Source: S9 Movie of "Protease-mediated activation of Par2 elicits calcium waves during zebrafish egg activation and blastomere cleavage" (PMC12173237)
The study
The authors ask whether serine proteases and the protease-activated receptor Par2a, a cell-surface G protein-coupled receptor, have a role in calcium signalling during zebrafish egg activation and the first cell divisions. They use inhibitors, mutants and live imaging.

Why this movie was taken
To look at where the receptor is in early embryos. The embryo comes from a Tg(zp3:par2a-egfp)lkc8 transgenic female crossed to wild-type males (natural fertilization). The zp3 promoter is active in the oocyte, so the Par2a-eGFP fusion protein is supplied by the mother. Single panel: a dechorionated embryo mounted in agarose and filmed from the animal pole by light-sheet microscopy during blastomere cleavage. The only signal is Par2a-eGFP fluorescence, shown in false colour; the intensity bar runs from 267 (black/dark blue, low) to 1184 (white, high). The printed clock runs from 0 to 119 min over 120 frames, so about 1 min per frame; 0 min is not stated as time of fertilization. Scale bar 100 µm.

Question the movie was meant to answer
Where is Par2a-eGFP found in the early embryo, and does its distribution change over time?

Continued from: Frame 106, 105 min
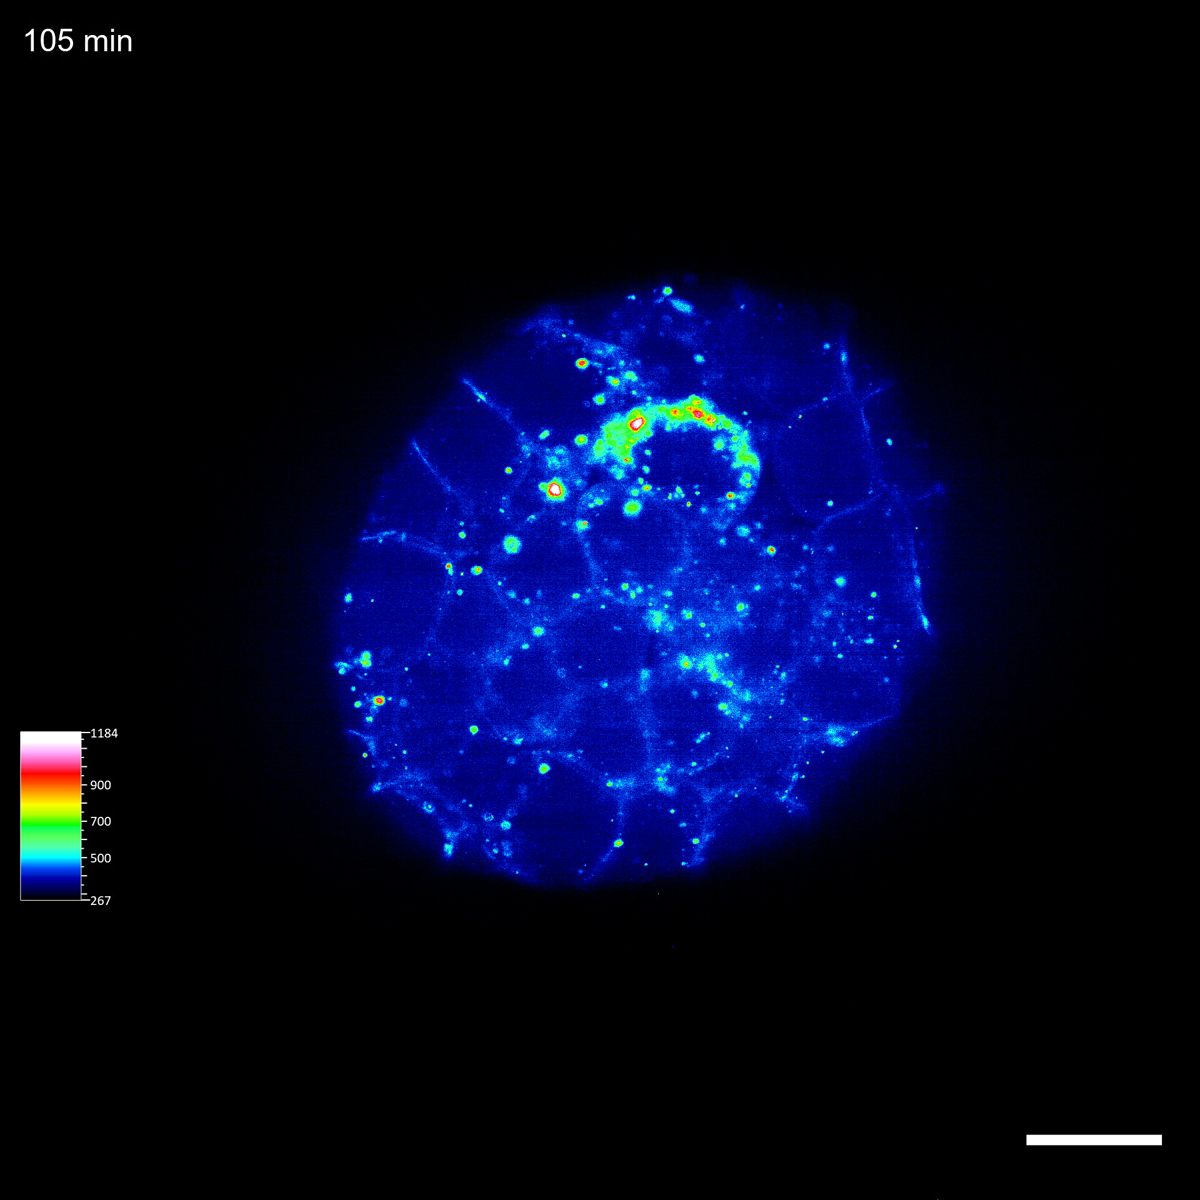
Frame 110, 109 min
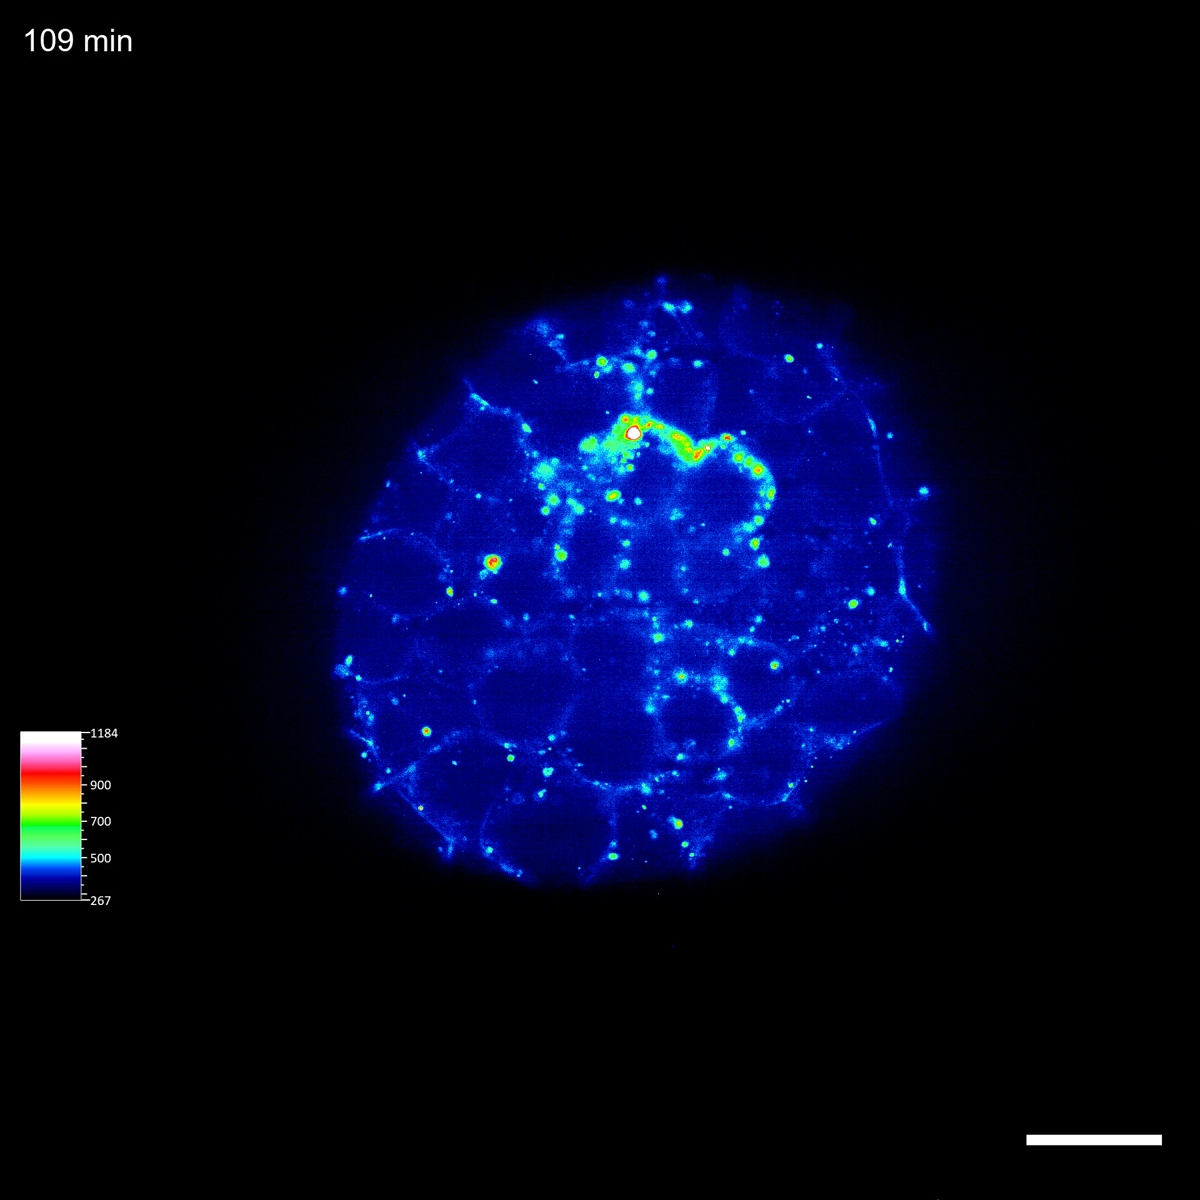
The embryo appears to enter its seventh division, about 14 minutes after the previous rounding. Haze spreads through the central cells by 107 min and blurs their contacts. Curved Par2a-eGFP outlines then emerge around rounded cells at 108–109 min, as expected if cortical tension again rises over adhesion.

The cell capped by the vesicle-rich arc is probably being cleaved. The arc is smooth until 107 min, then folds inward at 108 min into two lobes, with bodies dense at the notch and a faint haze beneath it. This favours rounding for division over simple sectioning of its narrow top, the alternatives left open at 105 min. A furrow pulling cortex and attached vesicles inward would fit, although two neighbouring cells entering the section could look similar, and no septum is resolved.

The smaller cluster opens into a ring around a rounded cell roughly 60 µm wide, so its bodies also lie along a cell periphery. Fusion is not visible, and the outer margin still lacks a continuous rim.

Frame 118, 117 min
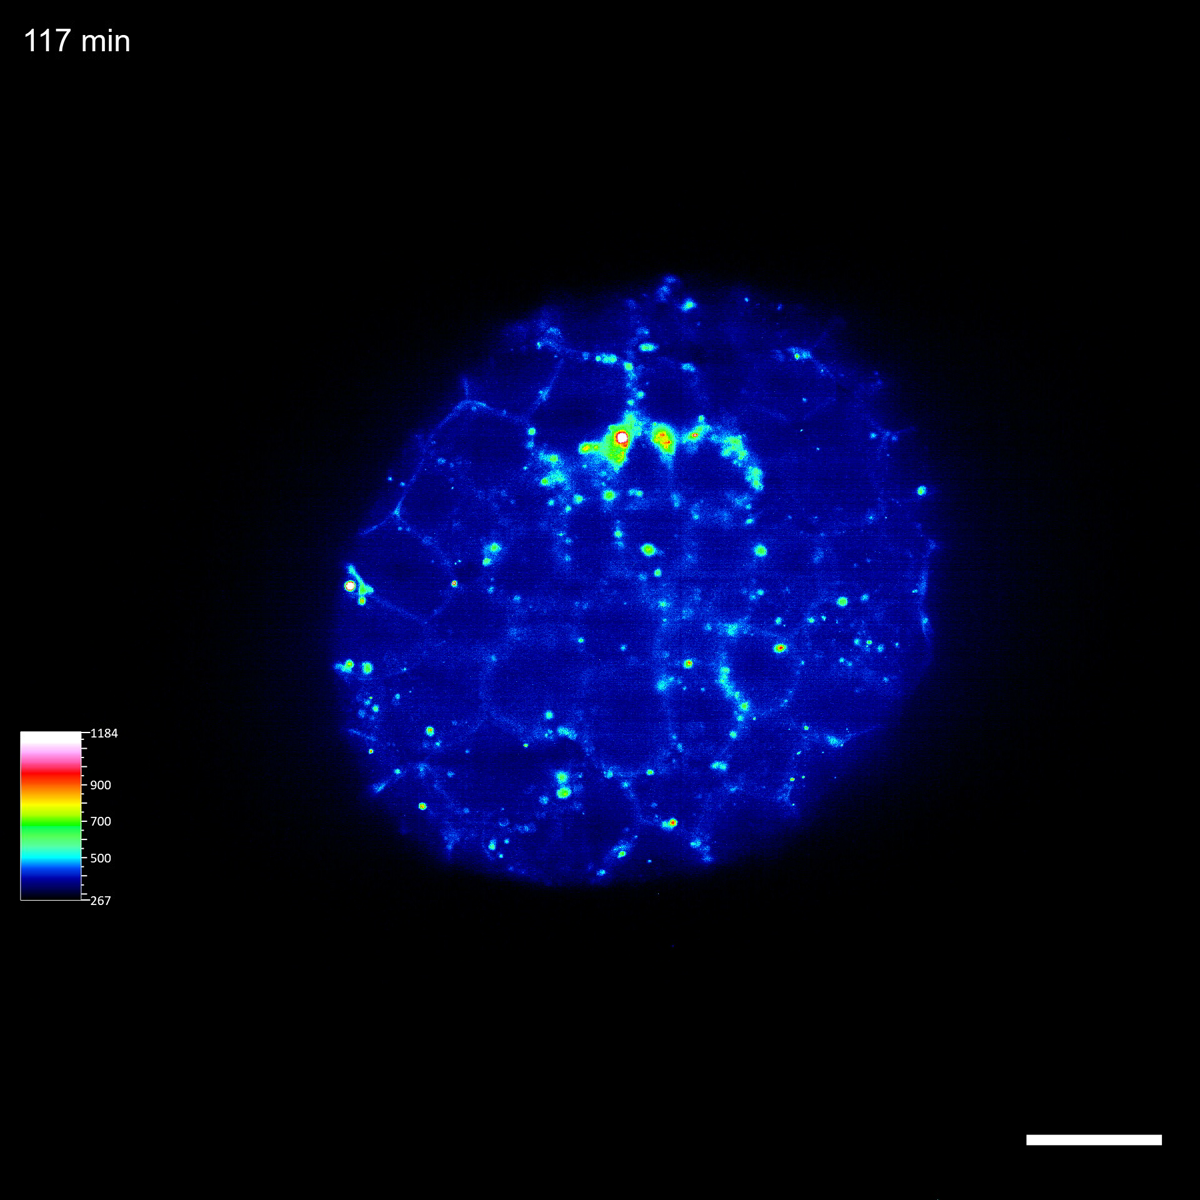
The blastomeres relax from seventh-round rounding and settle into angular contacts, repeating the recovery seen after the sixth round. Near one margin, curved outlines straighten into Par2a-eGFP-lined polygons that meet at three-cell junctions, as expected when cortical tension falls and adhesion recovers. Some central and marginal outlines fade, probably as those cells leave the section.

The notch in the vesicle-rich arc flattens by 112–113 min, and the arc then breaks into clumps by 116–117 min. The middle clump tapers onto a faint line between two cells, which supports cleavage there, although two older neighbours could look the same. The arc's descending limb thins, while the smaller cluster's ring loses one side and remains as a beaded row along a shared boundary. That ring was therefore probably a passing oblique view of cell contacts.

A body at the margin appears by 113 min and saturates by 115 min beside a short, branched membrane. Local concentration or movement into the section would fit; fusion is not visible, and a continuous outer rim is still absent.

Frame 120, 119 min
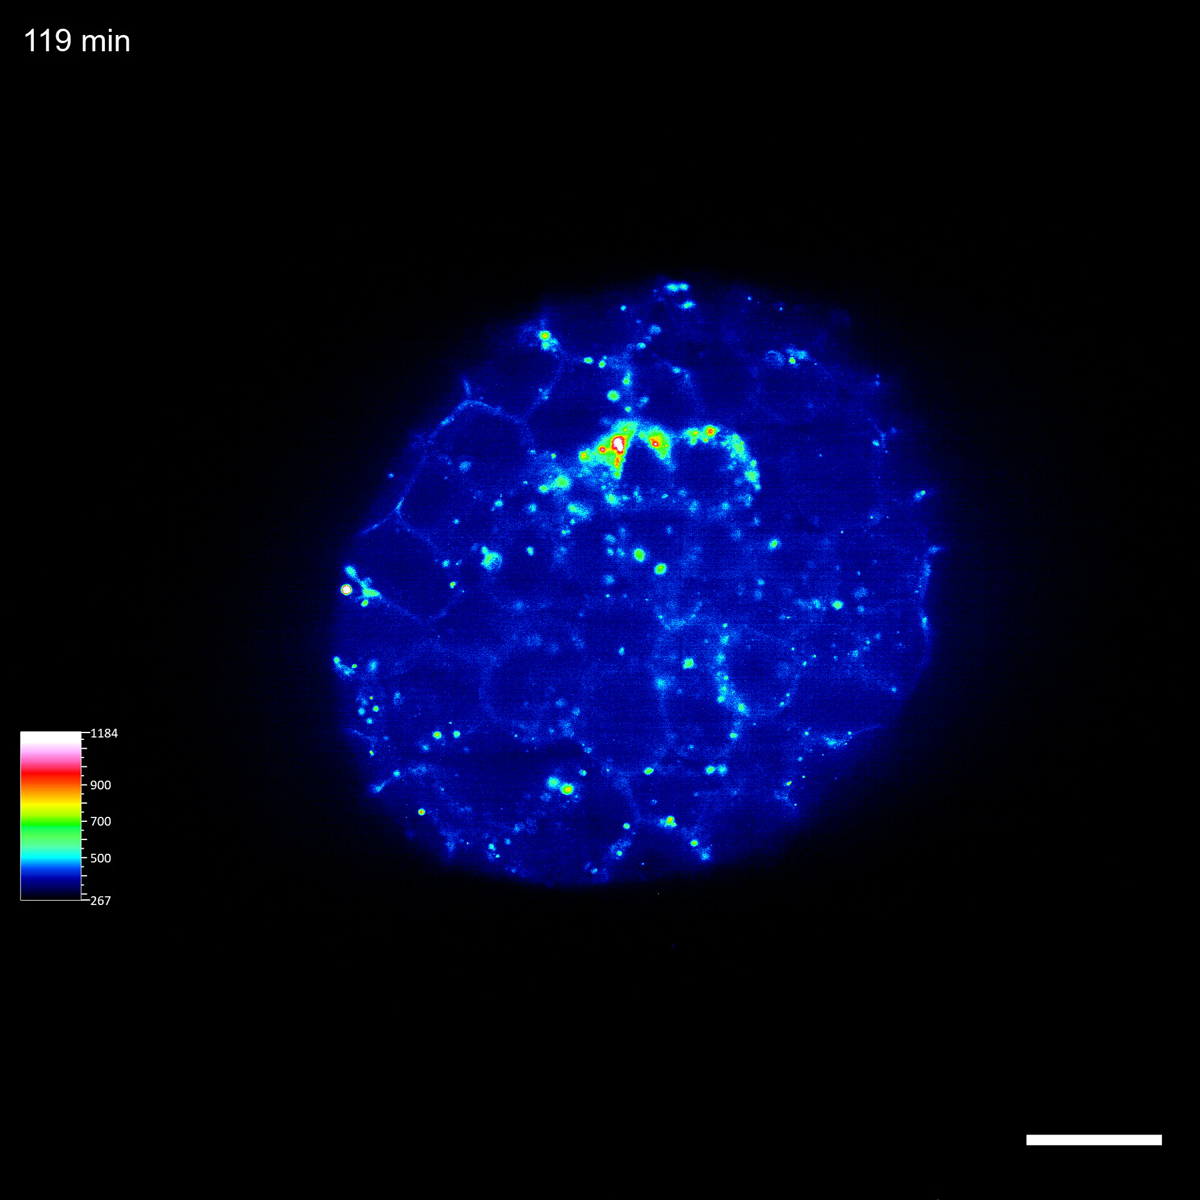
The blastomeres stay in the interval after the seventh round, with most angular contacts unchanged and no new rounding. If the roughly 14-minute rhythm holds, the next division would start just after the movie ends.

The main change is around the vesicle-rich arc. Its outer part reconnects by 118 min and by 119 min is a beaded cap over one rounded cell. The middle clump tapers between this cell and a narrower neighbour, again consistent with two daughters. My 117 min description of the arc breaking up was therefore too strong. The large saturated body becomes irregular, with smaller bodies resolved beside it, so closely packed vesicles are likely, though splitting is not shown. Several loose bodies shift or vanish within a minute, too fast to equate with receptor loss.

Across the movie, Par2a-eGFP persists in mobile vesicle-like bodies and faintly labels successive cell boundaries, with concentrations that shift as cells cleave and reshape. Membrane delivery, internalization and receptor activation remain undemonstrated.

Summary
The embryo divides its maternally loaded cytoplasm about every 14–16 min, while Par2a-eGFP persists in mobile, vesicle-like bodies and becomes visible at new cell boundaries. The large central signal peaks at 2 min and disappears by 10 min, probably because yolk or deep cytoplasm leaves the section. The first cleavage opens opposite notches at 4–5 min, and its labelled septum matures by 19 min. Four cells are present by 28 min, eight by 46 min, and a nearly complete sixteen-cell pattern by 60 min. Fifth-round boundaries follow at 68–80 min.

Bodies line up before some septa, notably at 34–39 and 62–64 min, and form large clusters on both arms of the first septum by 54 min, which become junctions by 60 min. Bright-body signal in the section about triples from 48 to 57 min and jumps by two-thirds between 78 and 79 min, so bodies enter from other depths; microtubule transport and cortical flow could add to this. Blastomeres round up at 94–95 and 108–109 min, then return to angular contacts, probably as cortical tension rises and falls. At 119 min, bodies still cap cells beneath the shifting arc, and fainter receptor signal outlines many contacts.

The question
The movie answers this partly. Par2a-eGFP lies in scattered and clustered bodies, at low level in cytoplasm, and along blastomere boundaries, with no continuous rim on the outer margin. Its distribution changes: no boundary signal at 0 min, lines at each cleavage (10–19, 28, 46 and 60 min), clusters at junctions (60 min), and body-rich arcs around cells (95 and 119 min). Paired lines at 46 and 60 min support receptor on both neighbouring membranes. Depth matters: the section shifts for one minute at 31 and 88 min, and different bodies and contacts appear. Without membrane or organelle markers, a non-transgenic control and volume data, the movie cannot identify the bodies, exclude autofluorescence, separate enrichment from doubled membrane, or show delivery, internalization or activation.

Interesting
1. Bodies align before some septa (34–39, 62–64 min), while others form with few. Spindle or furrow microtubules may gather vesicles. The association is moderately certain, a delivery role weakly supported. Test: image microtubules and membrane together, track bodies in volume, and apply brief nocodazole treatment.

2. A few neighbouring cells hold most bodies. At 60 min two zones, together about a tenth of the section, carry over half the bright-body signal, and at 119 min one carries about half. Both zones began on the first septum. Germ plasm also gathers on early furrows and passes to few cells [PMC12130248], so the bodies might share that route, giving blastomeres different protease sensitivity. The unevenness is clear in this section, but tilt or sampling could cause it. Test: co-image a germ plasm marker, measure whole-cell Par2a-eGFP across several embryos with non-transgenic controls, and compare calcium signals by lineage.

3. The first septum bends by 28 min, and its central contact lengthens from about 55 to 90 µm by 39 min, so one diagonal pair stays in contact. Offset furrow tension may set this packing and decide which cells signal by contact. The shape change is fairly certain, its cause speculative. Test: laser-cut septa and image myosin and cadherin.

